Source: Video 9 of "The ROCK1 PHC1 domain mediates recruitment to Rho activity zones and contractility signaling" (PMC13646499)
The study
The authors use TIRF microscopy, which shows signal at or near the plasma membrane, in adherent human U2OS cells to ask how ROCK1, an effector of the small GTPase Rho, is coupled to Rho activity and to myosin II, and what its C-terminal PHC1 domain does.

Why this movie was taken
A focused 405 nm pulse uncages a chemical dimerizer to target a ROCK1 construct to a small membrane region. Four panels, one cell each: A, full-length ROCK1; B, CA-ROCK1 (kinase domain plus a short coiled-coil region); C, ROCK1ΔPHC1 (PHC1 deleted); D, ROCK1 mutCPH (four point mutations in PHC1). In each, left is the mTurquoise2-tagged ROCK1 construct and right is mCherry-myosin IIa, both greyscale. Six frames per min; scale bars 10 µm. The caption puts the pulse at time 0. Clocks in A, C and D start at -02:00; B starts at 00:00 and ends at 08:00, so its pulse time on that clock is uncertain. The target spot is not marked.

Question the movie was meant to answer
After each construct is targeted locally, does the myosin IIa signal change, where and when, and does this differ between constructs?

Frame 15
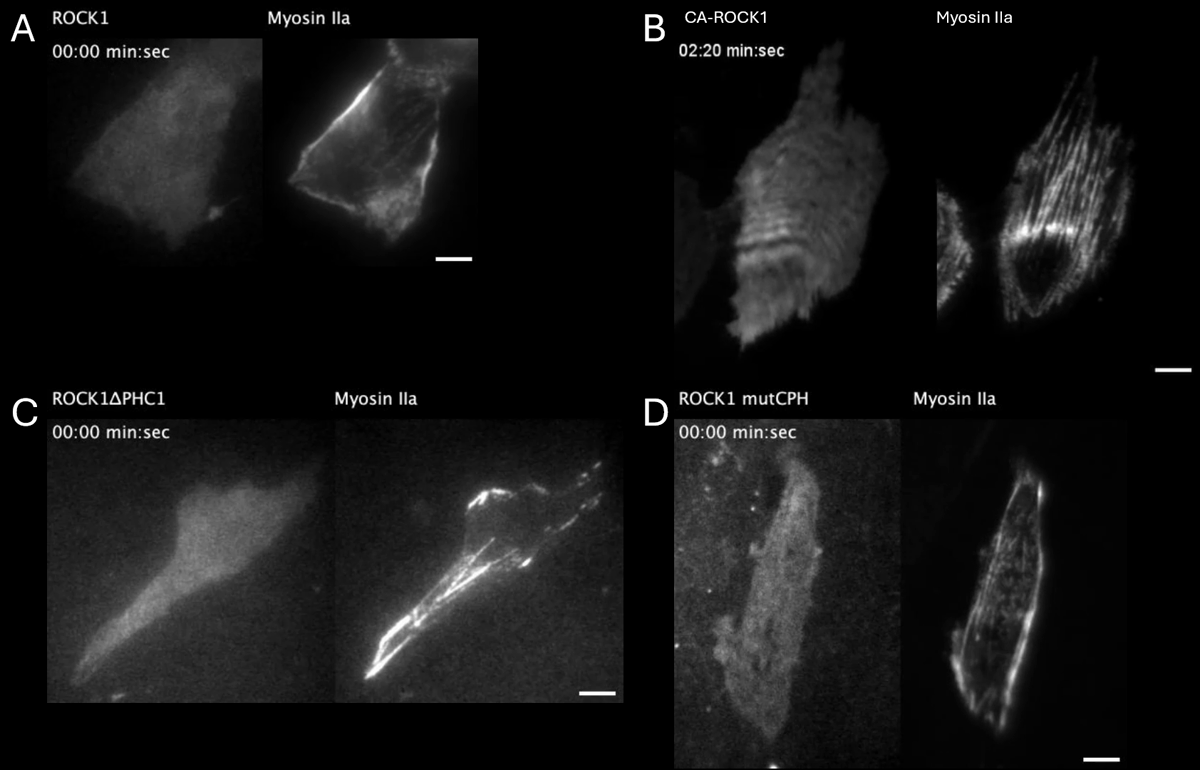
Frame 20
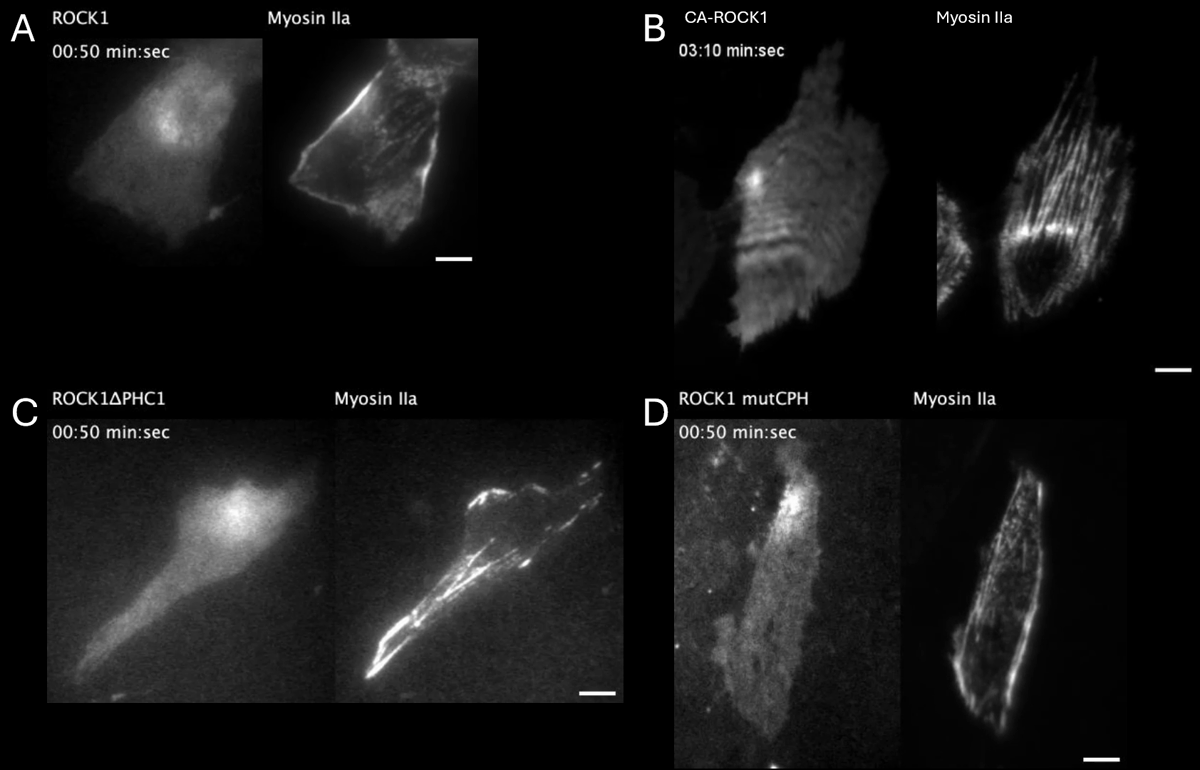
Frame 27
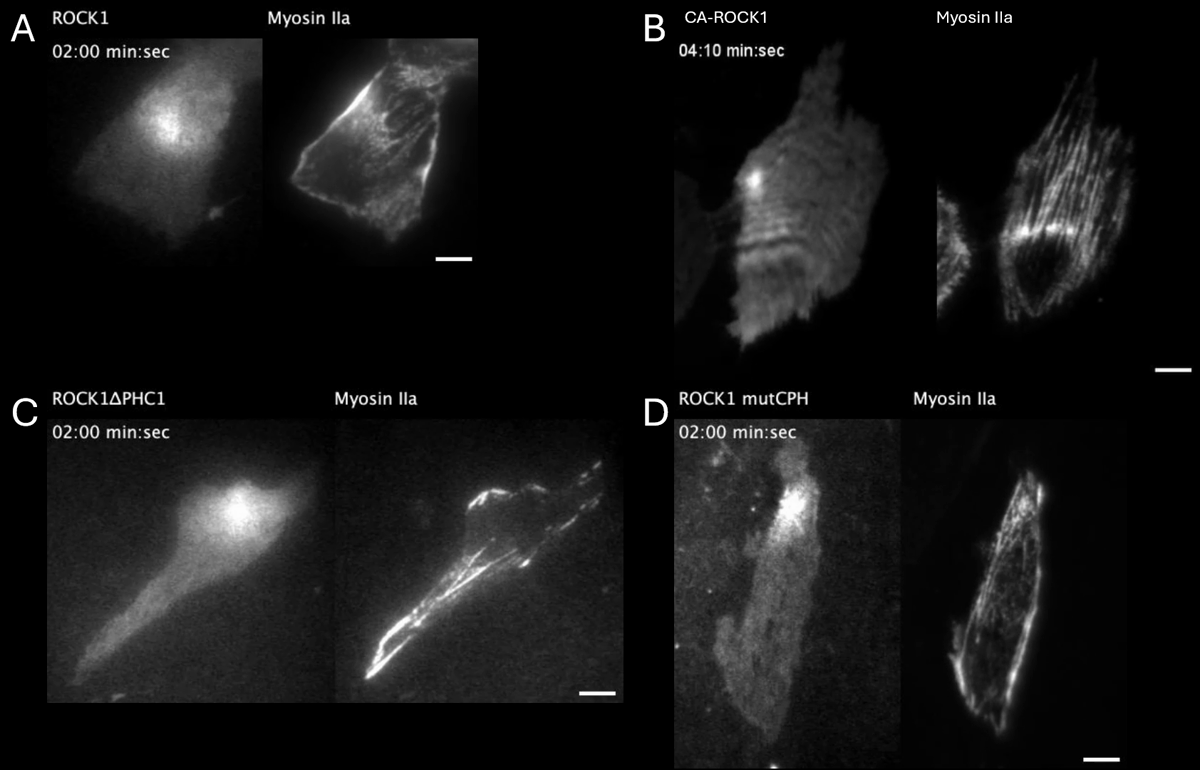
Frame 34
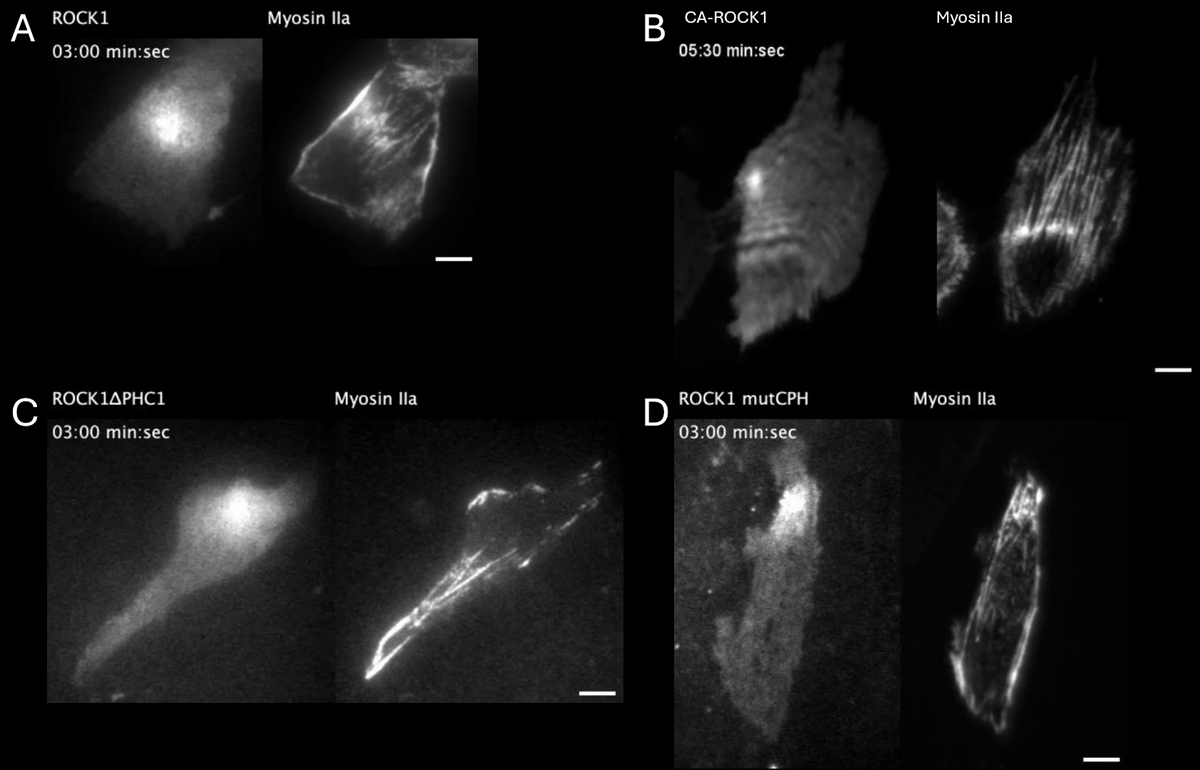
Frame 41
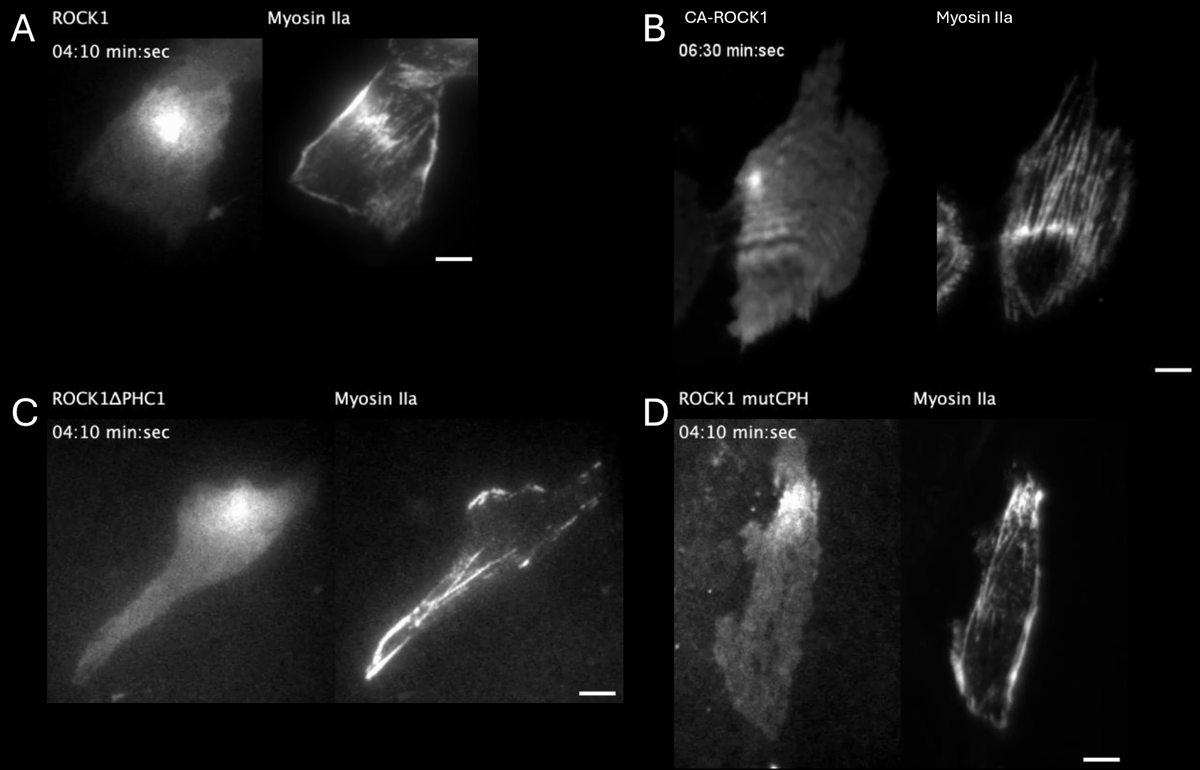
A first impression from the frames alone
Point-mutated PHC1 still supports the myosin response, whereas PHC1 deletion goes with none. Seen in frames: both kinases gather strongly after time 0, but myosin IIa fills the narrow end only in the mutCPH cell, to about four times baseline. The membrane under ΔPHC1 stays myosin-poor. Inference: PHC1 may have two separable jobs, a surface hit by the point mutations that helps ROCK1 reach the membrane, and another feature (folding, spacing, orientation or myosin contact) needed for output once it is there. Alternative: the mutCPH tip started richer in myosin and was already remodelling, and the ΔPHC1 patch lay over sparse actomyosin.

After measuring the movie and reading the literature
PHC1 point mutant gathers myosin, PHC1 deletion doesn't
In one cell each, a ROCK1 kinase with four point mutations in its tail domain gathered myosin when pulled to a spot on the membrane, while a version lacking that domain did not; the source paper already reports this contrast from repeated experiments.

What cannot be tested comes first. The movie has one cell per construct, and no kinase-dead control, inert replacement of PHC1 or phospho-light-chain stain; a search of the paper's text found none either. The contrast can be measured here, but its cause cannot.

ROCK1 drives contraction by activating myosin II. In this movie light tethers ROCK1 variants to a patch of membrane. Both variants gather: 3.2-fold for the PHC1 deletion, 2.4-fold for the point mutant. Myosin then rises 3.2-fold in the one point-mutant cell and stays at 0.98 in the one deletion cell, within the range of sham patches in that cell; the wild-type cell, measured identically, gives 2.8-fold. Small blocks within the patch agree: 36 of 37 rise in the point mutant, 81 of 82 in wild type, 3 of 63 in the deletion. 'Four times' applies only to the patch core.

Several measurements limit this. The deletion patch started over sparse myosin (0.23 of the cell's average) and the mutant patch over rich myosin (1.49). Comparing overlapping densities favours a real difference, but only weakly, since panels are scaled separately. One shifted deletion outline reads 1.23-fold, so a small gain is possible. Up to about 22% of the mutant tip's gain could be myosin moved from elsewhere in the cell. This single pair also shows little of the large excess over wild type that the paper reports.

The paper supplies the replication. Its text, captions and Figure 5 legend report equal recruitment but strongly reduced myosin for the deletion, and a late response more than threefold above wild type for the point mutant, with error bars from three independent experiments. I could not view Figure 5 itself. The Discussion proposes a positioning role for PHC1 and a separate delayed inhibitory role. A reviewer asked exactly why deletion and point mutant differ, and the authors replied that PHC1 does more than autoinhibit.

The other half of the idea, that the mutated surface aids targeting, fits Video 5: isolated wild-type PHC1 gathers at local GEF-H1 and the mutant does not, one cell each.

The two-job reading thus fits but is unproven; misfolding or wrong spacing of the deletion remains the strongest rival. The nearest outside paper opened shows that ROCK2 can keep its activity yet fail in cells when its length changes, and a structural paper already cites the present result.

Verdict: real in these two cells, and already reported and discussed by the authors. Nothing observational is new.

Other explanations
1. ΔPHC1 misfolded, or tethered with wrong spacing: about 0.25. It would also fit the null CA-ROCK1 result. Not excluded; the place of the eDHFR tag is inferred from construct names.
2. Altered contact between the two ends of ROCK1 frees mutCPH: about 0.1 as the main cause of the contrast; the authors raise altered intramolecular contacts. Against simple autoinhibition: full deletion gives no gain.
3. Local myosin density or cell geometry alone: about 0.07. For: 0.23 against 1.49 start density, and D blocks sample only the richer range. Against: mainly the authors' replicated quantification; my tertile comparison is only weak evidence.
4. Imaging artefact (narrowing, drift, focus, bleaching, scaling): about 0.03. Against: rest regions stay near 0.94x, the D outline widens, ROI shifts do not change the result. Panel B myosin drops about 30% in one step at the pulse (48.4 to 33.6), possibly bleaching, so that control could hide a weak gain; C shows no such step.

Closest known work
PMC13646499 (source, opened): the same contrast, quantified and discussed. Nothing observational is left as new.
PMC13737125 (opened in passages): cites Gierse et al. that PH-C1 recruits ROCK1 yet dampens myosin activation; its isolated kinase is less active than full length in vitro. No local recruitment of ΔPHC1 against point mutant seen in those passages.
PMC4686654 (opened in passages): shortening ROCK2's coiled coil by 5 nm or more abolishes stress fibres while kinase activity stays. Same separation of catalysis from output; differs in altering length, in ROCK2, without local recruitment.
PMC3857177 and PMC3061879: not opened, titles and openings only.

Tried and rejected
Rejected: tip narrowing (outline widens) and a rise before the pulse (slope slightly negative); ROI threshold, ROI shift and drift; sham regions; saturation and duplicate frames. Not settled: matched start density (weak overlap, separate display scaling) and redistribution (up to about 22% of D tip gain). Reading dropped: that the movie itself shows mutCPH far above wild type; it does not (3.2x against 2.8x).

